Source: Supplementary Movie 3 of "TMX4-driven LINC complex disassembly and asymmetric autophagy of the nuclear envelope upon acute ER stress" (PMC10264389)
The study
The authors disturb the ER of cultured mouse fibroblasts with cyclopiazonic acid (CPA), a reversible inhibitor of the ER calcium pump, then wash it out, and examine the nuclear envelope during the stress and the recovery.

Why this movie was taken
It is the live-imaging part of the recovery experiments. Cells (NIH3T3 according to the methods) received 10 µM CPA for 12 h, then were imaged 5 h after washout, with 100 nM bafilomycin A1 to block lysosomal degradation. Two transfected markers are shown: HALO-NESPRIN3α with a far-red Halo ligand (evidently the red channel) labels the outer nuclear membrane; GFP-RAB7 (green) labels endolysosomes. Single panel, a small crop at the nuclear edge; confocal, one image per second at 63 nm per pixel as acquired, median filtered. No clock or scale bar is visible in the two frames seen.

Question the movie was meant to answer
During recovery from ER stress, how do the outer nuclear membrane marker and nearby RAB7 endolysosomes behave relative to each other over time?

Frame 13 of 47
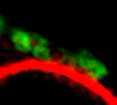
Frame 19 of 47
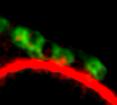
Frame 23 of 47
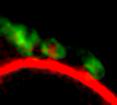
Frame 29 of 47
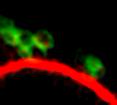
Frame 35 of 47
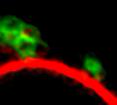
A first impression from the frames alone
Outer nuclear membrane enters the endolysosome while still attached, is cut, then travels with it. Seen: a NESPRIN3α bulge continuous with the envelope projects into a RAB7 organelle (18-20), and a link persists through 22-23. The link is gone by 24, and the bright patch then moves with the RAB7 ring as the gap to the envelope widens (25-29). Joint movement argues against chance overlap. Inference: direct, microautophagy-like engulfment of attached membrane, with scission as a late step, rather than uptake of already free vesicles. One optical plane cannot exclude a hidden link, or adjoining ER as the source of the overexpressed marker.

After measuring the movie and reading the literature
Nuclear envelope membrane pinched off into an endolysosome
In one event in one recovering mouse fibroblast, a piece of outer nuclear membrane marker bulges towards a degradative organelle, loses its visible link to the nucleus over a few seconds and moves off with that organelle; the paper already displays this event, and whether the membrane was inside the organelle before the cut cannot be told.

What could not be shown comes first. The claim that membrane enters the endolysosome while attached needs volume data, and there is one optical plane. In the frames before separation the organelle's centre is green: it falls from 71 in frame 18 to 34 in frame 23 and becomes a dark lumen only in frame 24. Enclosure before the cut is therefore resolved in 0 of 6 frames. Everything here is one event in one cell; the paper's other movies are tomograms where viewed or described.

What is seen: a red NESPRIN3α bulge rises from the envelope among RAB7 signal in frames 19-23, and from frame 24 a red patch sits inside a RAB7-rimmed ring. The red path to the envelope falls from 0.87 of blob brightness in frame 23 to 0.38 in frame 24 and 0.14 in frame 26. Because the envelope is saturated, I asked whether a free blob at the same height would look joined. Frames 21 and 23 clearly exceed that model (165 against 138; 121 against 85); frames 20 and 22 do not. The same model applied to six detached frames is exceeded slightly in two, so only the large excesses count. A link is thus supported in 2 of 4 frames, and a faint one in frame 24 is not excluded. Patch and ring then make a similar net move while the other RAB7 group stays put, but their frame-to-frame steps correlate only 0.41-0.51.

The best explanation is direct capture of outer nuclear membrane at the envelope, about 0.65. Vesicles already free but close by remain a serious rival: the paper reports such vesicles at this recovery time. Overlap in depth could also mimic early entry. The cause of scission is untested.

The paper already presents this. Figure 2b follows the same event with numbered arrowheads; the text speaks of detachment and capture, and the discussion of direct capture by micro-ONM-phagy. Figures 3 and 5 give population evidence for the route, and Figure 4 EM of contact and of a detaching vesicle. What I did not find there is the order of enclosure and cutting. For that order the nearest precedent is lysosomal engulfment of inner mitochondrial membrane, where TSG101 loss leaves internalised vesicles attached; the group's ESCRT-dependent ER work is the nearest in pathway.

Verdict: a real, already published event. The ordering is an unproven refinement with n=1. Counting attached-stage endolysosomes by volumetric or correlative imaging, with and without ESCRT function, would decide it.

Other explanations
1) One or more vesicles already free but close to the envelope, taken up locally, the link being blur or further vesicles (about 0.25). For: frames 20 and 22 fit the free-blob model; the paper reports free ONM-derived vesicles at 5 h recovery (Fig. 1h) and budding ones at 12 h (Fig. 2a). Against: large excess in frames 21 and 23, though several vesicles in a row could give it.
2) Endolysosome above or below the bulge, so that early entry is overlap in depth (about 0.25 for the attached phase; compatible with later capture). For: green fills the ring centre in frames 18-22. Against: none decisive.
3) Cargo from adjoining perinuclear ER carrying overexpressed marker (about 0.1). For: dim red haze beside the envelope; no ER marker. Against: the blob rises from the envelope edge in successive frames and is brighter than the haze.
4) Bleed-through, compression or drift (under 0.03). Against: red is strong where green is weak in the lumen after frame 24; other RAB7 group is still.

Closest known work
Nearest: PMC10264389 (opened), the source; same event, same micro-ONM-phagy reading; order not stated.
Nearest for the order: PMC7616637 (opened passages): live imaging of lysosomes engulfing herniating inner mitochondrial membrane which pinches off; with TSG101 depleted, internalised vesicles stay attached. Same idea, other organelle, with the perturbation that is missing here.
PMC11135864 (opened): authors' summary, ONM vesiculates and portions are engulfed; no order.
PMC6838186 (opened passages): ESCRT-III micro-ER-phagy in the same recovery; EM of endolysosomes taking in SEC62 vesicles; with VPS4A inhibited, vesicles remain beside them. ER, cargo described as vesicles.
PMC11999474 (opened passages): live yeast micro-ER-phagy, about 8 s per event; no link to the source membrane scored. PMC12365329 (opened passages): its protocol.
PMC13201548 (search abstract only): fission yeast envelope protrusions with Atg8.
Left as new: only a possible order, enclosure before separation, for outer nuclear membrane, unproven in n=1.

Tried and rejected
Red continuity alone as proof of attachment: rejected, since blur reproduces frames 20 and 22. My first blur model, with one blob shape, called frame 20 borderline; with several shapes it fails. The position correlation of 0.92 overstates co-movement, because it follows a shared trend; step correlation is 0.41-0.51. Automatic peak tracking failed in frames 12-19 and 21 (locked on the envelope edge), and those ratios were dropped. Ring fits in frames 18-22 find no dark lumen. A simple red maximum for the right-hand contact was useless because it includes the saturated envelope. One script failed on a syntax error. Searches 21, 30-33 found no closer live case of mammalian nuclear-envelope microautophagy, within openly licensed papers.

